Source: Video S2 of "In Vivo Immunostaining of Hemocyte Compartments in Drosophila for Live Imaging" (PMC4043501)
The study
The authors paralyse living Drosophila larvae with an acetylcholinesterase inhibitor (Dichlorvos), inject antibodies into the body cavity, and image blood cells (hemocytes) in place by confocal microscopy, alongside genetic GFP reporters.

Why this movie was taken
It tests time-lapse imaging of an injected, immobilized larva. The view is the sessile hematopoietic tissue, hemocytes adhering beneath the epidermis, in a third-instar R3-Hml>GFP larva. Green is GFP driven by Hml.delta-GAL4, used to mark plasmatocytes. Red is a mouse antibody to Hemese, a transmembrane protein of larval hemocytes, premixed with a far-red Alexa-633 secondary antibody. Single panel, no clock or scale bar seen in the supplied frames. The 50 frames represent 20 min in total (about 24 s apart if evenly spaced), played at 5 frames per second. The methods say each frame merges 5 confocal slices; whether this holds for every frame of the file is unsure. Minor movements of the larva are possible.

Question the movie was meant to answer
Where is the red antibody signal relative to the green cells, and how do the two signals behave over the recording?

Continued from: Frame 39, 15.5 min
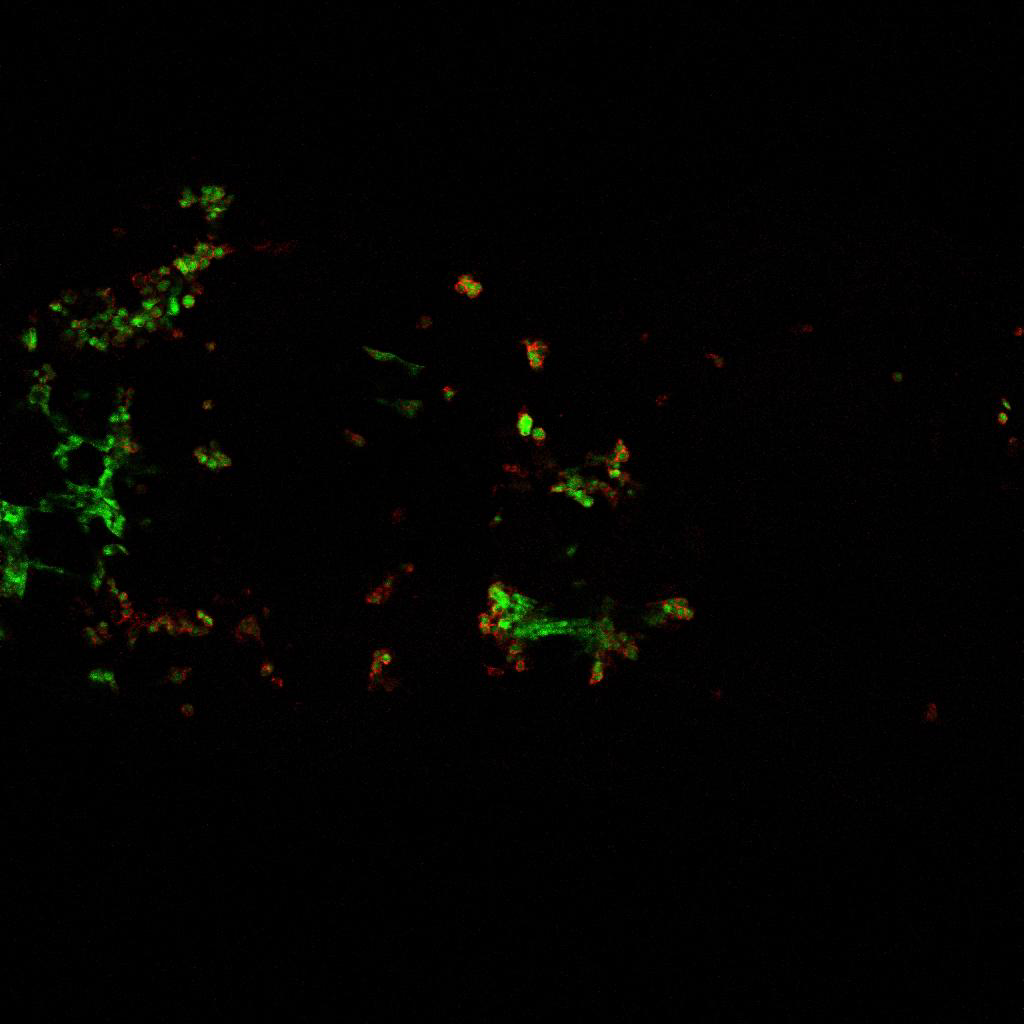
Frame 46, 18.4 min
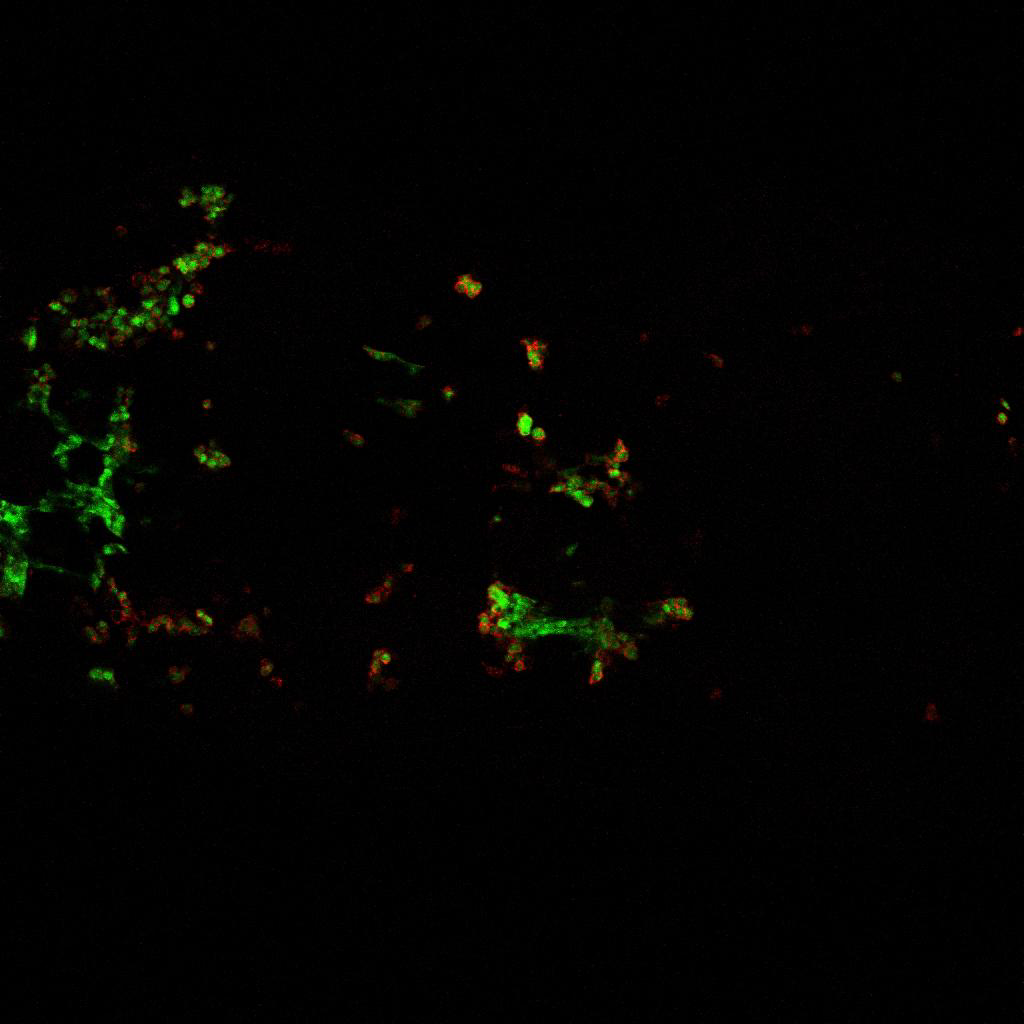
The sessile hemocytes remain anchored and quiet to nearly the end of the recording: clumps, pairs, isolated cells and the two spindle-shaped cells keep their places and contacts, with no clear departure, arrival or division. GFP continues to recover slowly, by a few per cent. The thin strand in the GFP-positive network nearly disappears at 18.0 min while rounded cells beside it brighten, and both reverse within 24 seconds. That brief seesaw is too fast for withdrawal and regrowth, and again fits a momentary shift in depth. The body wall is otherwise almost still, so the paralysis is evidently holding.

Hemese still borders GFP-filled rounded cells and barely marks the network. The rims neither strengthen appreciably nor give way to caps or growing internal spots, so antibody binding had probably neared a plateau before filming began, with little visible turnover since. Uptake before the recording, or into vesicles just beneath the membrane, would be hard to distinguish from surface label here.

The weak Hemese-positive patch beside the network fluctuates without fading lastingly or moving, again favouring a dim cell near the edge of the imaged depth over a migrating one.

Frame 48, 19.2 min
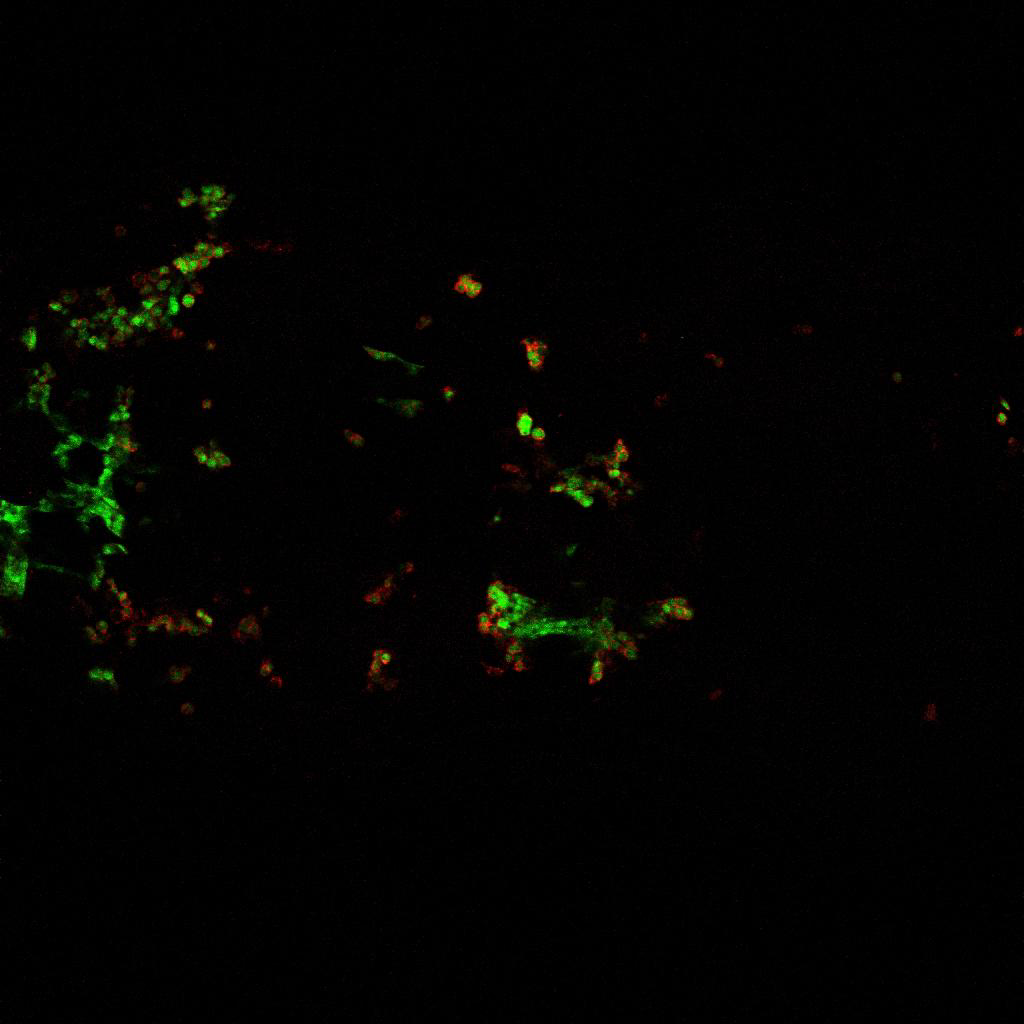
The sessile hemocytes did not visibly change over these last 48 seconds: clumps, the bright pair, isolated cells and spindle-shaped cells keep their places and contacts, and the GFP-positive network keeps its branches. The weak Hemese-positive patch beside the network is still there, in the same place.

Near the end of the recording, Hemese still lies mainly at the edges of rounded cells around GFP-filled interiors, without obvious caps or internal spots. Bound antibody has therefore probably stayed largely at the surface on cells that remain firmly attached and retain their cytoplasm, although slow uptake could escape this view. The network's identity stays unresolved: its persistent lack of Hemese beside well-labelled cells fits low Hemese, a covering or non-hemocyte tissue, and the movie cannot separate these.

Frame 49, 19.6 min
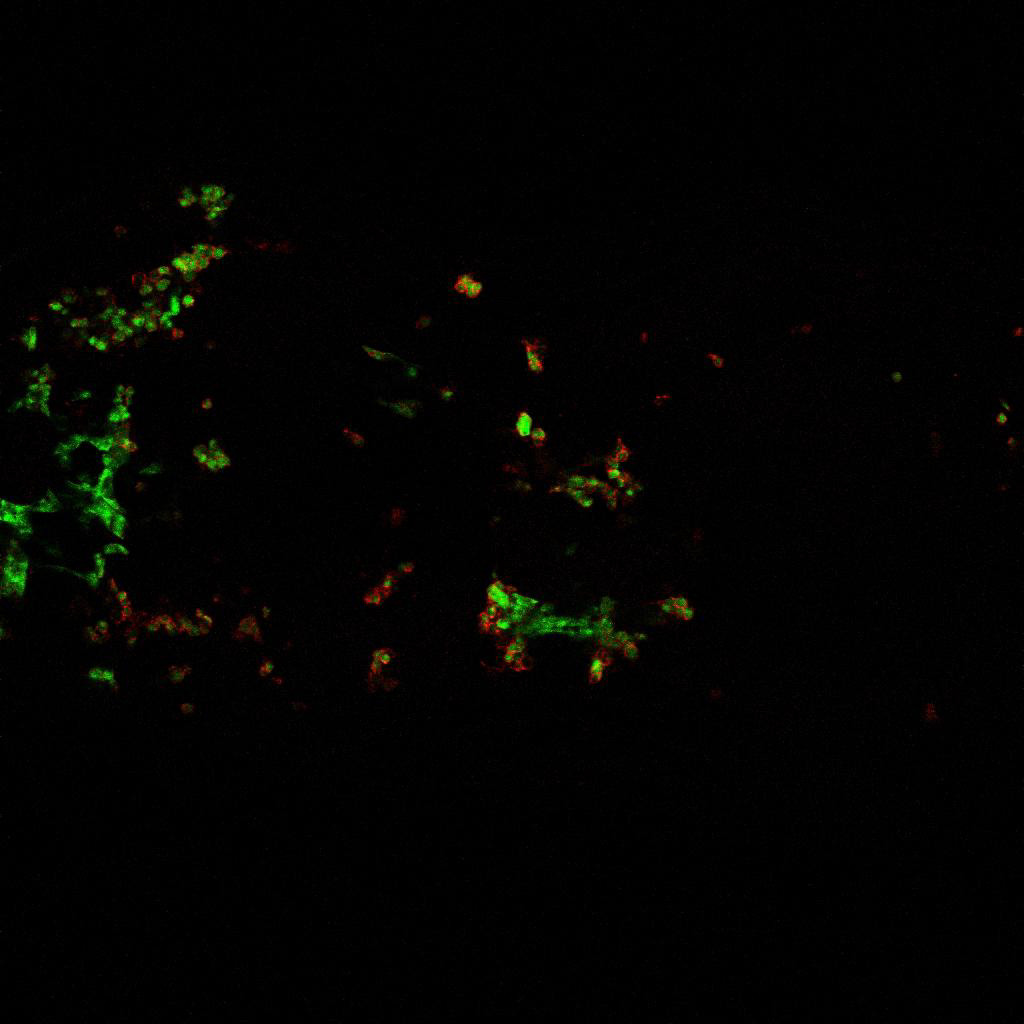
The sessile hemocytes end the recording still anchored: over these 24 seconds the clumps, the bright pair and the isolated cells keep their places. GFP dims in some cells of the central cluster while neighbours a cell or two away brighten or show crisper Hemese rims, and the network's connecting strand almost drops out as rounded cells beside it brighten. Such mixed changes fit a slight shift in tissue depth rather than loss of GFP, antibody shedding or rearrangement of the cluster.

This slightly different view helps separate the two signals. Hemese lines the borders of the clustered cells around GFP-filled interiors, and one cell in the large upper cluster still shows the ring around a GFP-poor centre that it has kept throughout, supporting a genuine GFP-low hemocyte. The branching network and the broad GFP-positive band between clumps remain nearly free of Hemese.

The thin link along one spindle-shaped cell has faded, leaving a small GFP-positive body at its far end. That body could be a second cell rather than part of the first; one frame cannot show a retracting process.

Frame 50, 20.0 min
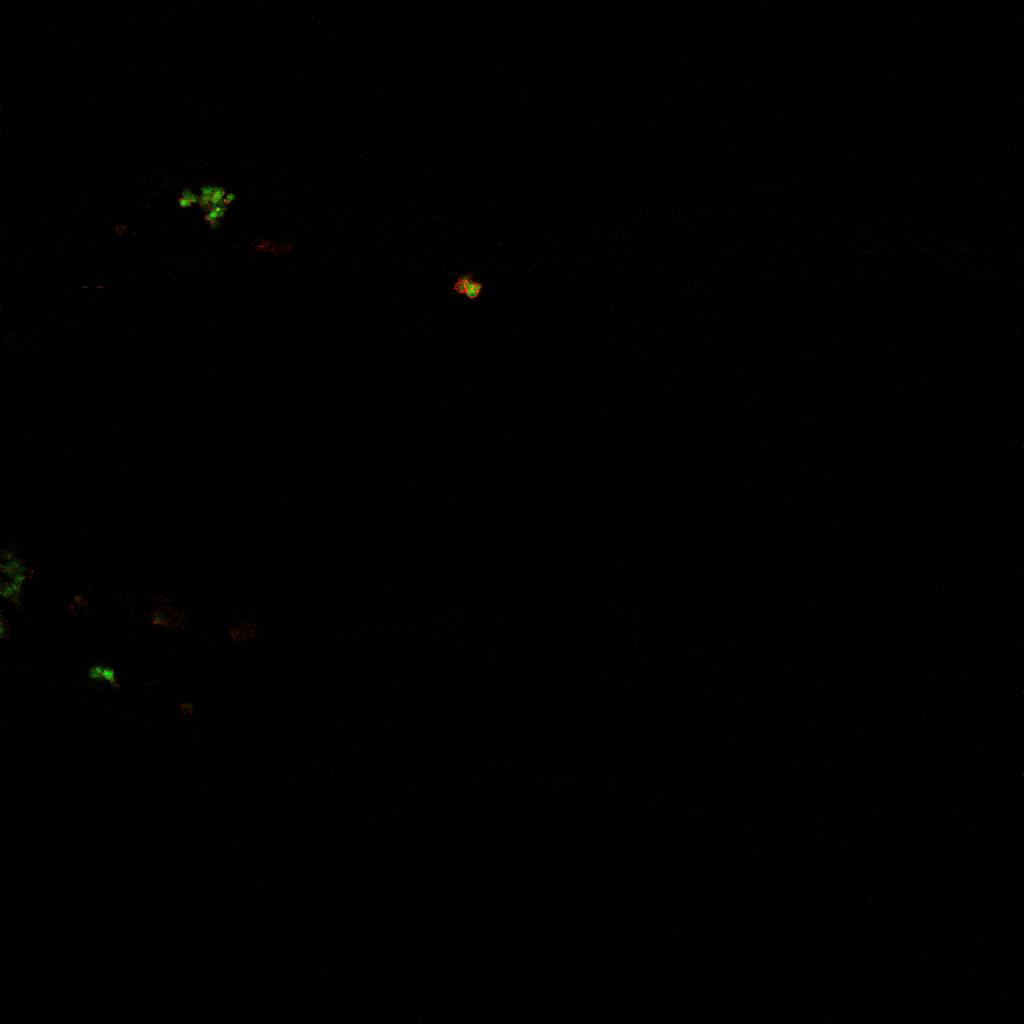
The sessile hemocytes probably remain attached at the end of the recording, even though most of the tissue disappears from this last frame. Neighbouring clumps, most of the GFP-positive network and most isolated cells lose GFP and Hemese together within 24 seconds, with no displaced cells or debris. Mass detachment or lysis should leave cells or fragments nearby, and neither bleaching nor antibody shedding would spare scattered cells while erasing both labels next to them. The survivors, including the uppermost clump, an isolated Hemese-rimmed group and a few lower cells, keep their places, and some are as bright as before. They lie mostly along the edges of the tissue, as expected if one or few optical sections cut a curved body wall. Background noise falls sharply too, and the authors' companion movie, which has no antibody, ends in the same way. An incomplete final merge of slices is therefore the likeliest cause, though a sudden depth change cannot be strictly excluded.

This frame therefore adds no evidence about antibody stability. The preceding frames carry the conclusion: Hemese stayed mainly at the borders of anchored cells around GFP-filled interiors, with no clear uptake or shedding, while the network remained almost unlabelled and unidentified.

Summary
Sessile hemocytes adhere beneath the larval epidermis in clumps or singly, bathed in hemolymph that can deliver injected antibody. At 0.0 min, anti-Hemese already lines many rounded cells that hold GFP inside. By 0.4 min faint GFP appears in many cells while Hemese is unchanged, probably because the first image was displayed differently. GFP then falls across the tissue by about 30 per cent until 10 to 10.6 min and recovers part of the way, to about 80 per cent of its 0.4 min level, by 19.2 min. Hemese dips by only about 8 per cent. At 4.5 min a strand of a branching GFP-positive network brightens abruptly along its whole length, then flickers and thins while staying anchored. It tends to dim when rounded cells beside it brighten, which fits an existing structure shifting in depth better than growth and retraction. Through 19.6 min, clumps and isolated cells keep their arrangement, with no clear division, departure or arrival. Neighbouring cells drift together, by up to about half a cell diameter, and regions drift in different directions, as if riding on a slowly deforming body wall. Paralysis probably helps preserve this pattern by limiting contractions. At 20.0 min most cells vanish while others stay in place; the companion movie without antibody ends the same way, so this is probably an incomplete merge of slices.

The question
Partly answered. Hemese lies mainly in rims and patches around GFP-filled interiors, best seen in rounded cells and clumps. Some cells show Hemese with little GFP, and the branching network shows strong GFP with almost no Hemese. GFP declines and then partly recovers, whereas Hemese stays nearly steady. No caps or growing internal Hemese spots appear before the final frame, and a well-resolved Hemese ring keeps its dim centre throughout. Most antibody therefore probably stays at the surface. Merged slices cannot exclude slow uptake or vesicles just beneath the membrane. Because GFP partly recovers, permanent bleaching cannot explain the whole trend, but shifting depth and possible changes in excitation prevent a reliable measure of bleaching or antibody loss. The 20.0 min frame is not usable for stability.

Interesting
The GFP-positive network stays nearly free of Hemese beside labelled hemocytes. It could be low-Hemese plasmatocytes, covered cells or another tissue expressing the driver. The contrast is clear, but its cause is unknown. Fixed, permeabilised staining for Hemese, plasmatocyte and tissue markers, plus a second driver, could separate these.

GFP dips and partly recovers in widely separated cells while surface Hemese barely changes. Excitation drift or a slow depth change is likeliest; a reversible change in cytoplasmic pH is a guess. A stable second cytoplasmic reporter, a fluorescent reference bead and full z-stacks would tell them apart.

A cell in the large upper cluster shows a Hemese ring around a GFP-poor interior from start to end. In other work, crystal cells lose Hml.delta-GAL4 expression as they mature [PMC4357286], so it could be a crystal cell, a plasmatocyte with weak driver activity or a less mature hemocyte. I am fairly confident that low GFP is real. A constitutive hemocyte label and a lozenge reporter would test its identity.

Cells able to engulf material show no obvious antibody internalisation. Hemese may turn over slowly, paralysis may alter uptake, or early uptake may have preceded filming. Confidence is low. Imaging from injection with a pH-sensitive antibody label, an isotype control and a known phagocytic cargo would distinguish these.

